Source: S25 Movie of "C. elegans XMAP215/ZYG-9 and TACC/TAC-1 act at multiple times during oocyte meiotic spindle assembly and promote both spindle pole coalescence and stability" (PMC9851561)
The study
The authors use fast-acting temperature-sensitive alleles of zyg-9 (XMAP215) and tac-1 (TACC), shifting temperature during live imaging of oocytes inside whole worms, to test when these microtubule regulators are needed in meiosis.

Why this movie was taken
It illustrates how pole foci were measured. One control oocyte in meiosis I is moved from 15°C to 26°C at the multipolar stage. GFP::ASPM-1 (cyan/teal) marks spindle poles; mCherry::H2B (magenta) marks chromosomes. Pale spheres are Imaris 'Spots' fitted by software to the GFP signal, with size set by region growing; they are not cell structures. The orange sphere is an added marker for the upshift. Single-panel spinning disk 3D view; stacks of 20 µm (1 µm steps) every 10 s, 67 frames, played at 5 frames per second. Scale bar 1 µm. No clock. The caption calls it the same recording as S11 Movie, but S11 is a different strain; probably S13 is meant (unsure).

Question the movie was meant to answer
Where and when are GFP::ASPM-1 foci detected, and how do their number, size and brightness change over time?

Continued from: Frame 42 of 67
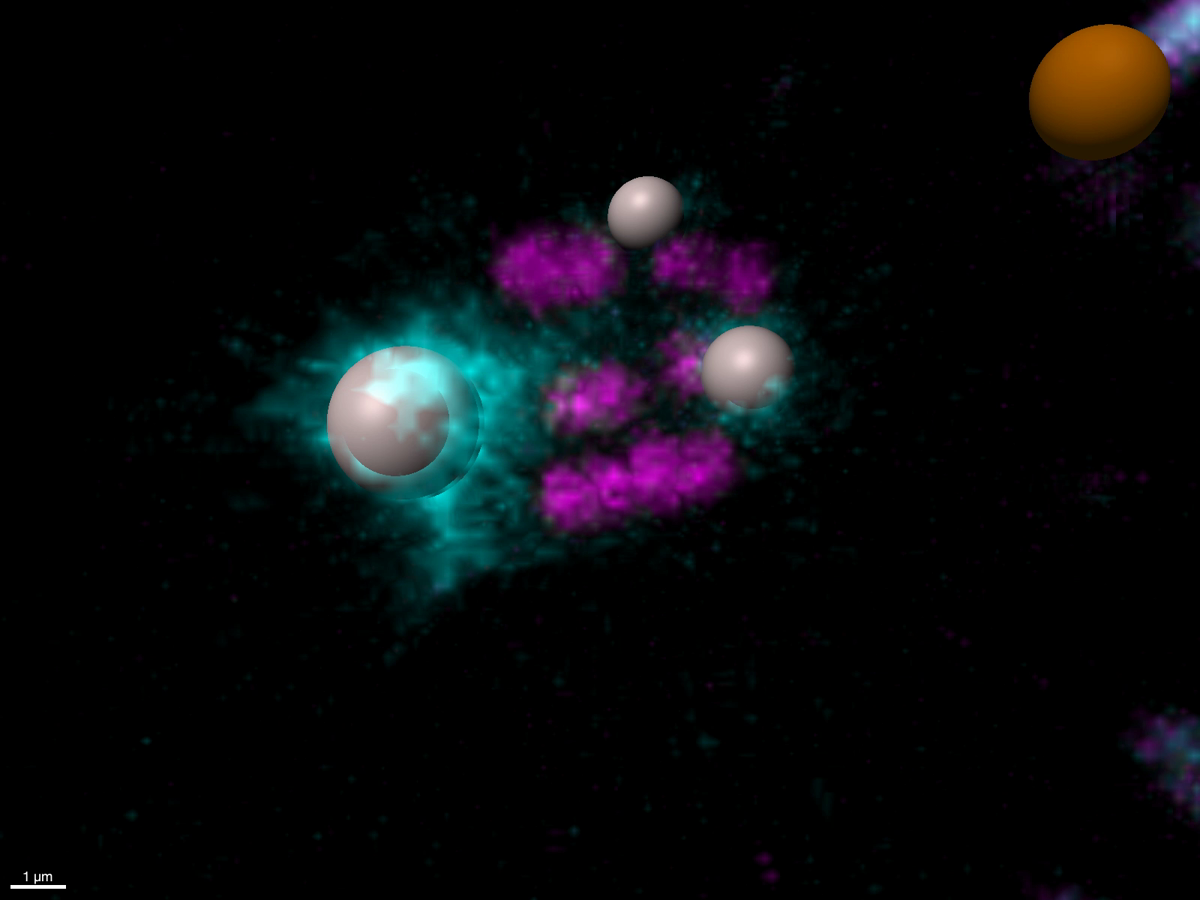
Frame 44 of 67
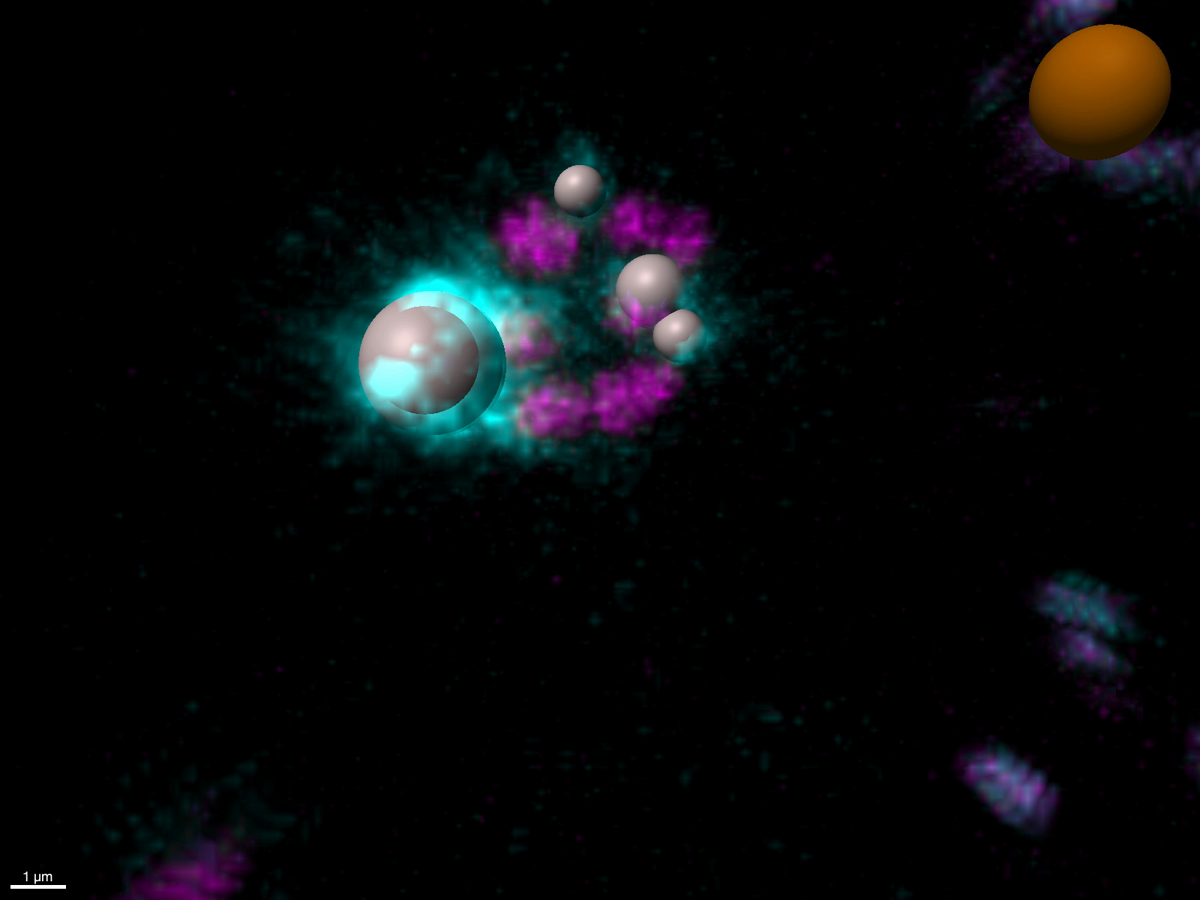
The oocyte draws its stronger pole tighter, while the weaker pole turns out not to be settled. About 220 s after the upshift, the stronger pole's short side arm has shrunk to a small patch, and its ASPM-1 forms one continuous mass beneath the large Spot, with a lobe reaching toward the nearest bivalent. Ten seconds later the lobe and patch have been drawn in and the mass is brighter and more compact, consistent with continued inward clustering of microtubule ends, while the Spot stays near 2.7 µm.

At the opposite pole, which holds only about a quarter as much ASPM-1, the single Spot is replaced by two smaller ones, each over its own faint patch. My earlier view that this pole was resolving was therefore premature: its microtubule ends are probably still held in two clusters. The third Spot, outside the bivalents, has lasted three time points with ASPM-1 beneath it, which favours a small stray focus over a threshold crossing.

The poles' projected separation falls from about 6 to 4.5 µm, but the bivalent array shortens too, so tilt probably contributes. The bivalents ring a dim centre, without a plate.

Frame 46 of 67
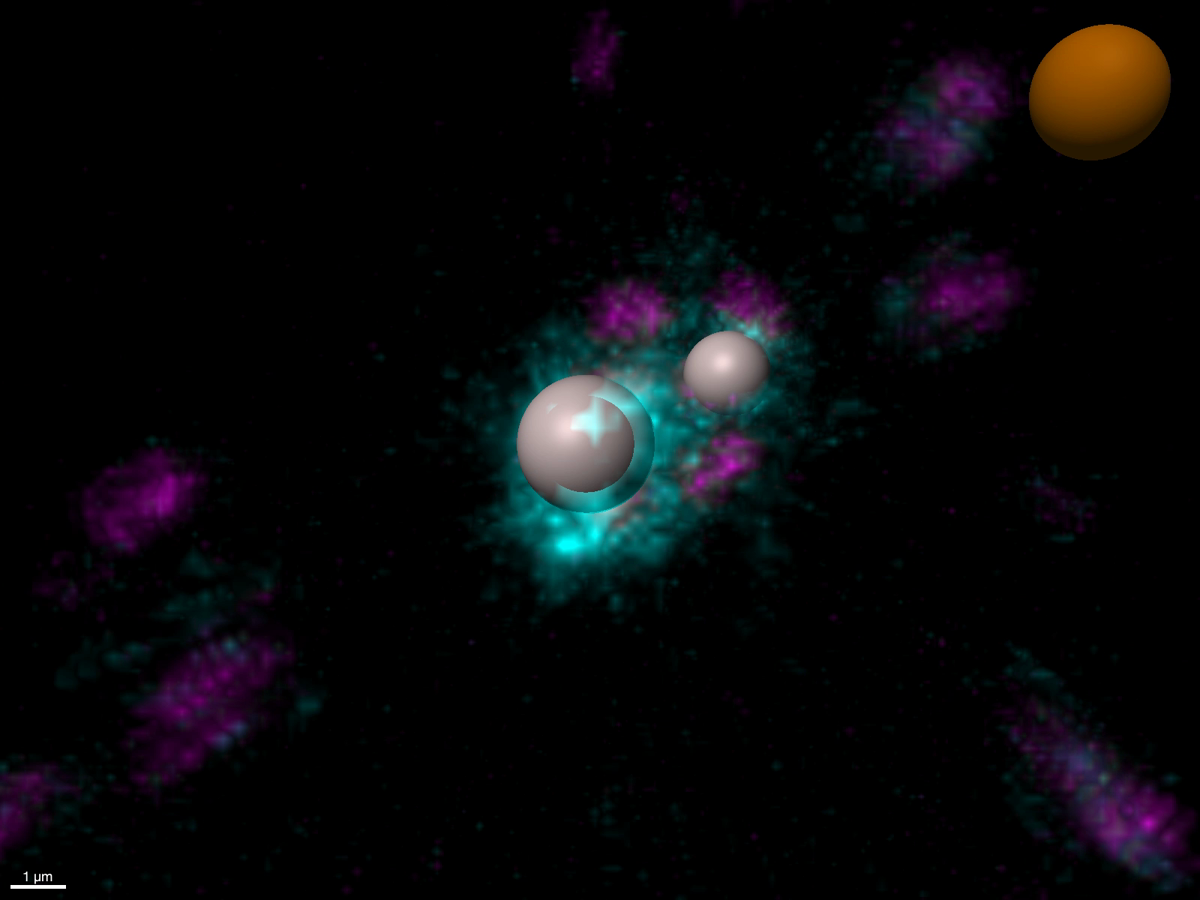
The oocyte gathers its weaker pole into one stronger focus, so the spindle reads as bipolar about 250 s after the upshift. Within 10 s one Spot of about 1.5 µm replaces the weaker pole's two, and one bright ASPM-1 core replaces the two faint patches, with about a third more signal than 20 s earlier while H2B does not brighten. This fits coalescence, with recruitment or inward gathering of microtubule ends. The stray third focus keeps its Spot, enlarged, for one more time point. Its Spot then vanishes, but faint ASPM-1 remains there, so this is probably lost detection rather than a merger.

At the stronger pole, ASPM-1 first stretches into an elongated mass that extends past its Spot, then contracts and dims, leaving a small bright patch outside. H2B dims at least as much in that last 10 s, so the dimming probably reflects a changed depth or tilt rather than loss of ASPM-1. The poles' projected separation drops to about 3 µm as other H2B-marked bodies enter the view, so worm movement probably tilted the axis. That tilt also blurs pole shape and hides some bivalents, leaving alignment unreadable.

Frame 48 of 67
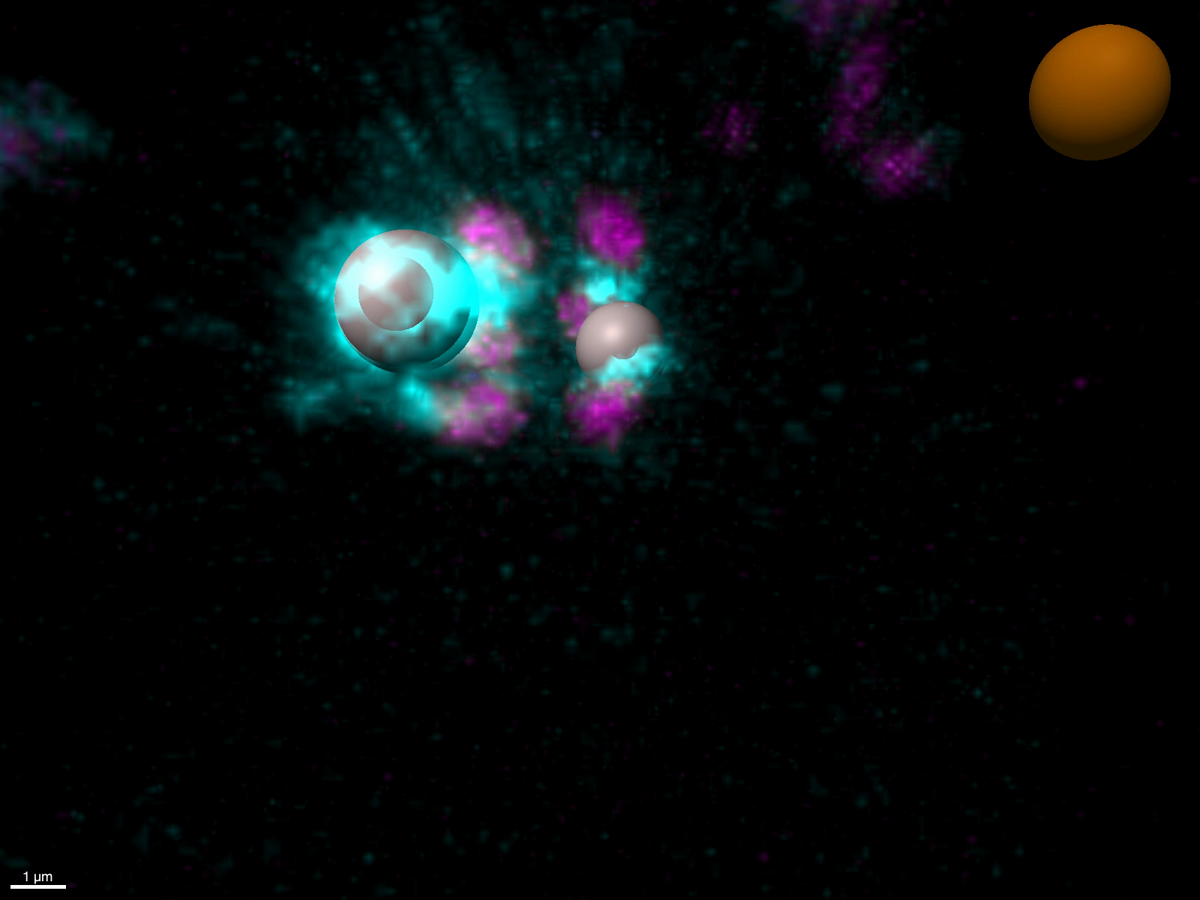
The oocyte holds its two-pole arrangement through a rapid displacement, probably worm movement, which strengthens the case for a bipolar spindle about 270 s after the upshift. Many outside H2B bodies pass beside it and mostly leave within 20 s, yet each pole keeps one Spot of nearly constant size (about 2.6 and 1.6 µm). Their projected separation rises back to about 4 µm, so much of the earlier shortening was probably tilt.

In this clearer side view, ASPM-1 forms a bright, broad mass at the stronger pole with a short side arm, and a larger and a smaller patch at the weaker pole. One Spot therefore does not mean one tight focus. The brightening in the last 10 s affects H2B too, so it may reflect changed depth rather than recruitment.

About six H2B bodies form two facing columns of three across the axis. This fits unaligned bivalents on the spindle; without clear segregation, I would not call it anaphase.

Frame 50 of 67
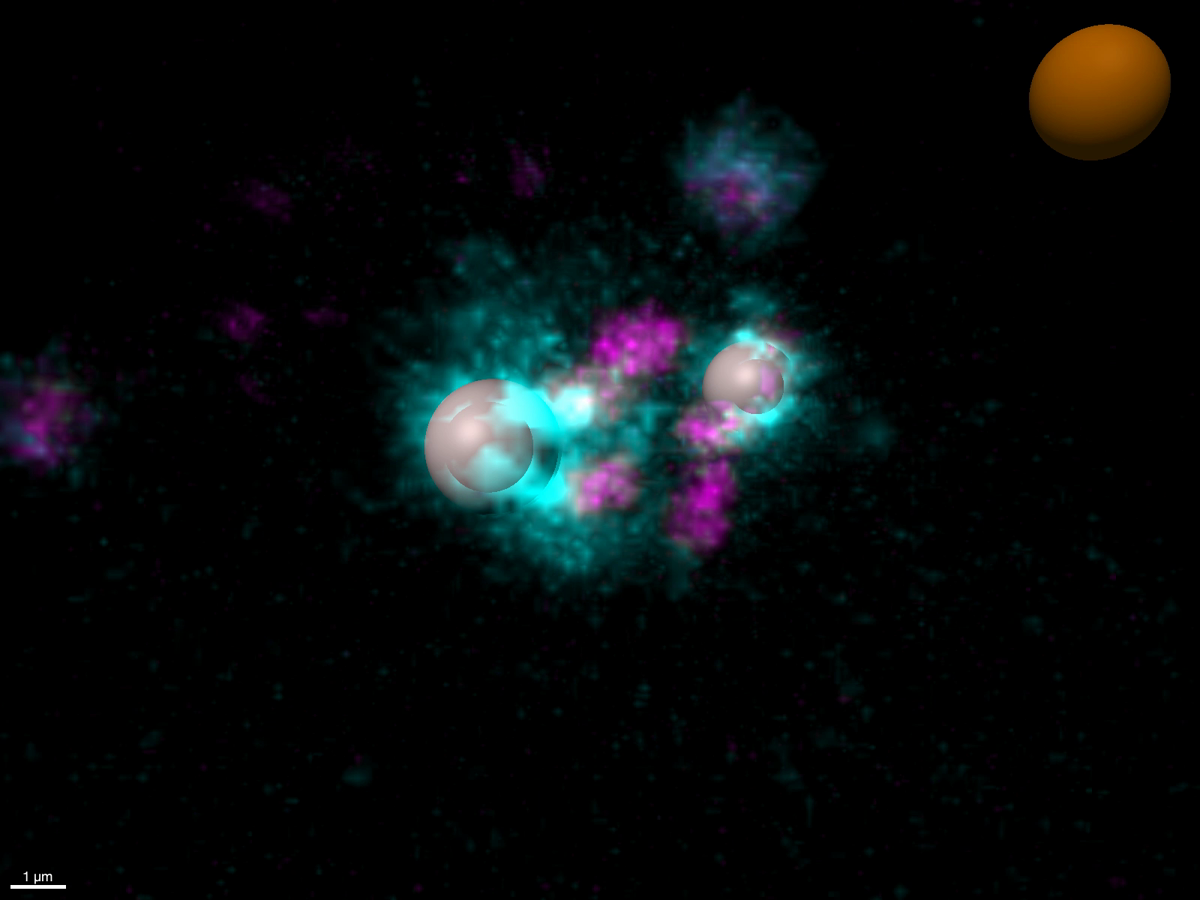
The oocyte keeps its bipolar arrangement through about 290 s after the upshift while it strengthens its weaker pole. There, ASPM-1 brightens by about a quarter in 10 s and becomes denser beneath and beside the Spot, which stays near 1.6 µm. H2B brightness does not change, so this fits recruitment or continued inward clustering of microtubule ends, although the axis turns during the last 10 s and could make the pole look more compact.

The stronger pole remains uneven. Its short side arm disappears within 10 s, but a faint ASPM-1 halo remains. The bright patch now beside the bivalents on its inner side is one of two short lobes that extend from the pole's continuous mass toward them. It is therefore probably part of this pole, perhaps microtubule ends not yet drawn in, rather than a separate focus.

The projected pole separation rises from about 4 to 5 µm, then holds, supporting tilt as the cause of the earlier shortening. The two bivalent groups do not move apart with the poles, which argues against anaphase; they still share no plate.

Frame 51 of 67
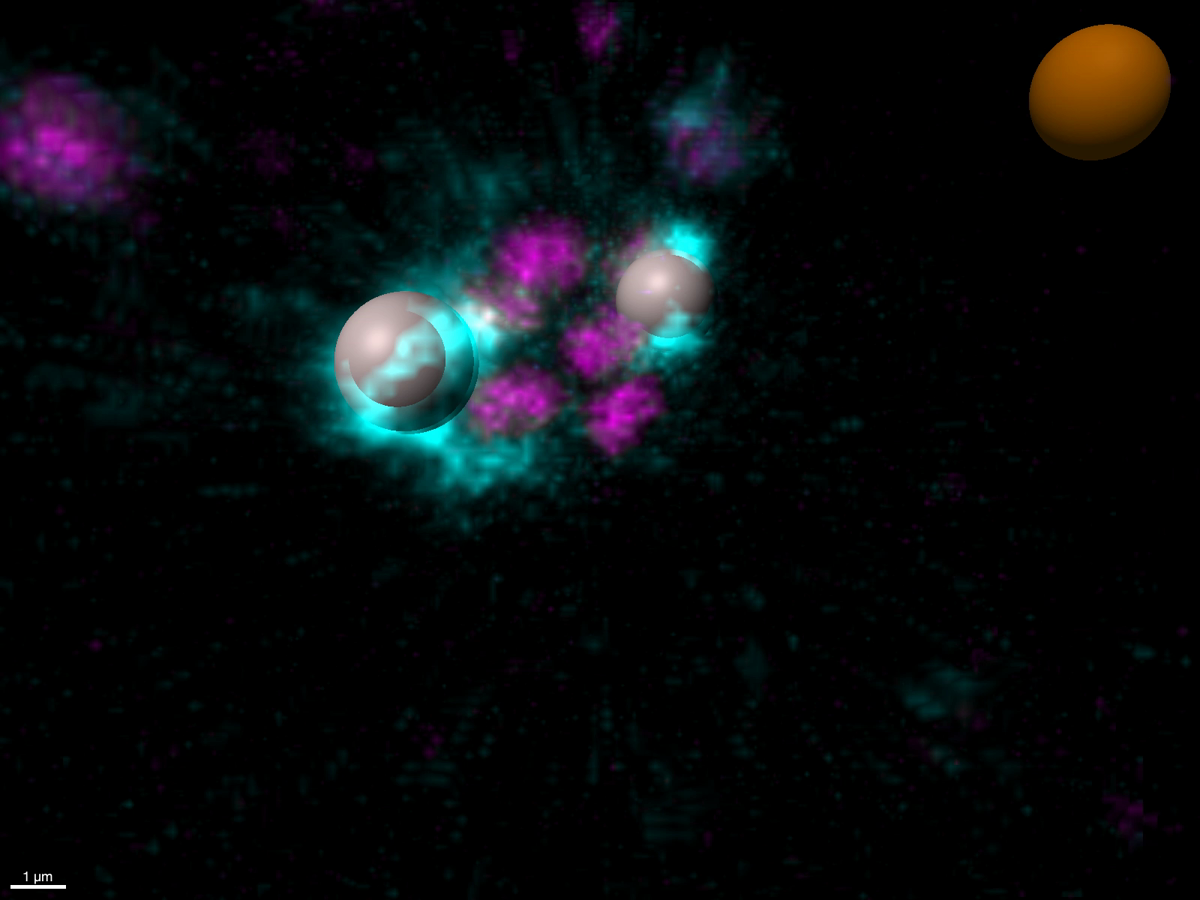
The oocyte keeps two poles about 300 s after the upshift, but the weaker one is not a single tight focus. Its ASPM-1 now forms an elongated band with two bright ends on opposite sides of the Spot, which grows from about 1.6 to 1.8 µm. The densening seen before was therefore either short-lived or a product of viewing angle. Microtubule ends there are probably held in neighbouring clusters that one fit spans.

At the stronger pole, the broad ASPM-1 halo thins and most signal lies in one dense, continuous mass beneath the Spot. Of the two inner lobes, one persists, shorter, as a tail beside the nearest bivalent, and the other is no longer distinct. This fits further inward gathering, although a turn could also hide a lobe.

The whole spindle shifts by nearly 2 µm, and outside H2B bodies move too, so worm movement may alter these shapes. Pole separation holds near 5 µm. About six bivalents are again distinguishable between the poles, without a plate or segregation.

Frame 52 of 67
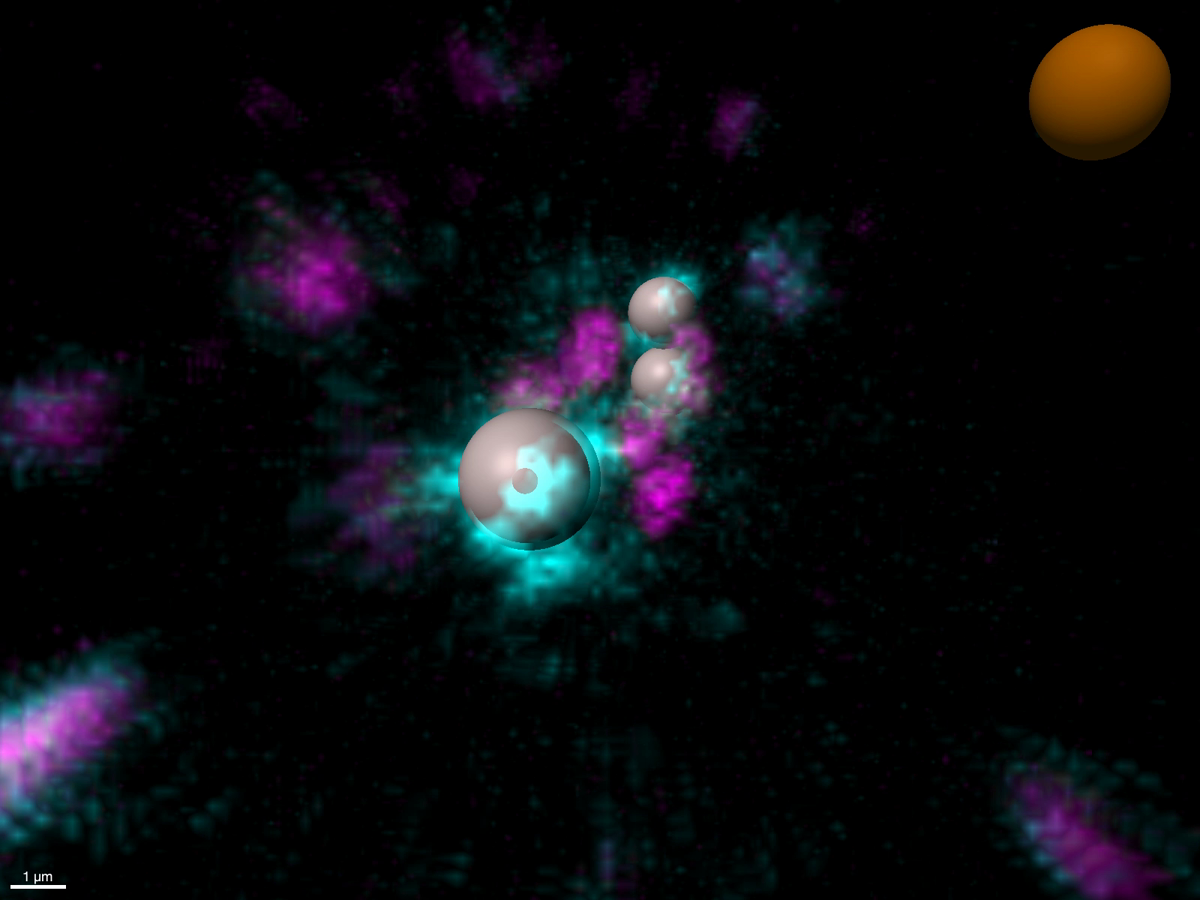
The oocyte's weaker pole now registers as two foci about 310 s after the upshift, supporting the view that its ASPM-1 sits in neighbouring clusters of microtubule ends. One Spot of about 1.7 µm gives way within 10 s to two of about 1.1 to 1.2 µm, spaced about 1.2 µm apart, where two bright patches had flanked the single fit. This is probably the software separating clusters already present rather than a pole splitting, especially as ASPM-1 there now looks dimmer.

The stronger pole keeps its Spot near 2.5 µm, with short ASPM-1 arms outward and a patch reaching toward a bivalent, so it remains loosely focused. Other H2B bodies sweep into view and the whole spindle shifts and turns, so worm movement probably explains why the projected pole separation falls from about 5 to between 3 and 4 µm. The visible bivalents form an arc facing the stronger pole; with at least one probably hidden, that arc is not evidence of a plate.

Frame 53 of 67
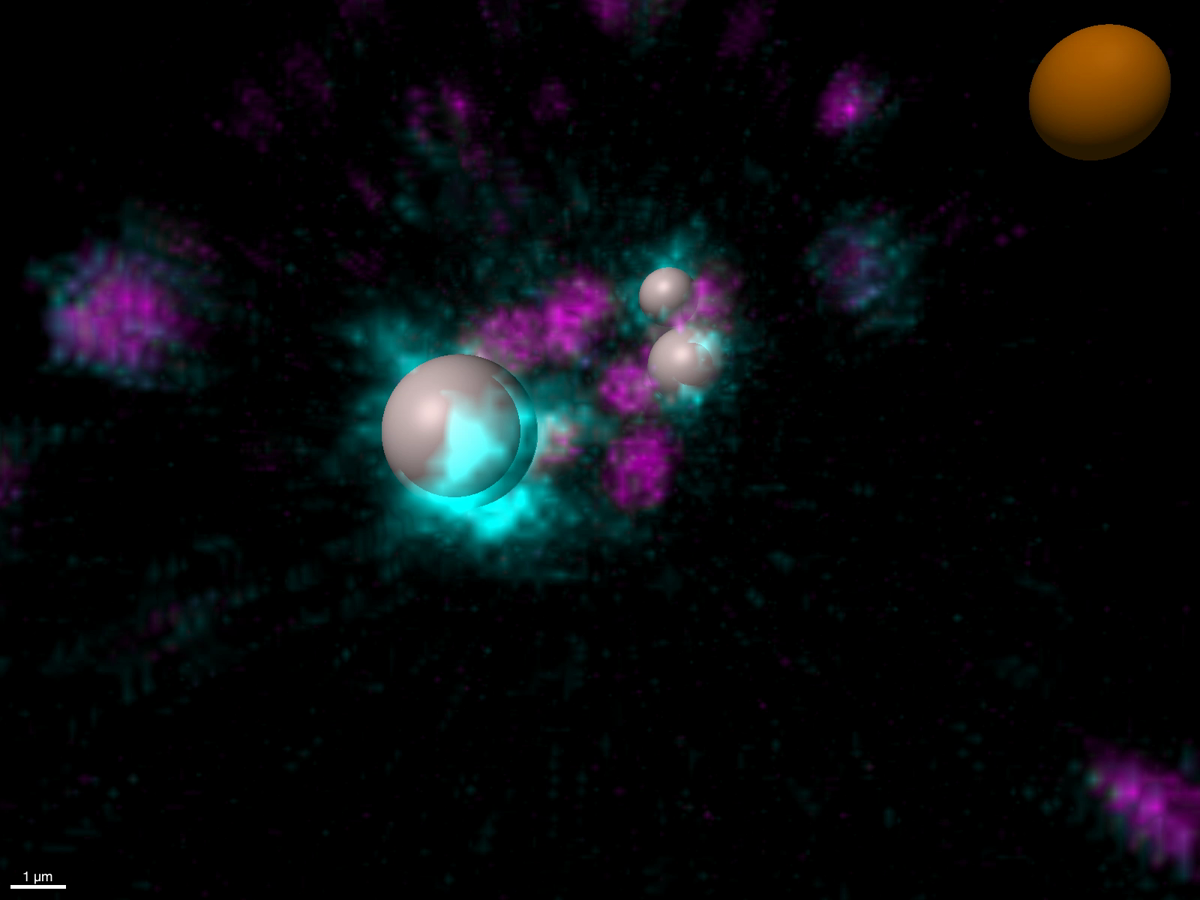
The oocyte keeps its weaker pole as two neighbouring foci about 320 s after the upshift, so the split is not just a one-frame fit. Both Spots persist about 1.3 µm apart (roughly 1.0 and 1.3 µm wide), each over its own ASPM-1 patch, the one nearer the chromosomes now brighter. This favours two real clusters of microtubule ends not yet drawn together.

At the stronger pole, the ASPM-1 patch that reached toward a bivalent is no longer distinct. Signal lies in one dense mass beneath the Spot, spilling past its outer edge, with a fainter arm to one side, while the Spot stays near 2.6 µm or slightly more. Inward clustering could have gathered the patch, but the spindle has shifted and turned, so a changed view could equally hide it.

The projected pole separation recovers from about 3.4 to 4.3 µm, supporting tilt as the cause of the last drop. About six bivalents are visible again, including a small H2B body beside the stronger pole, scattered between the poles without a plate.

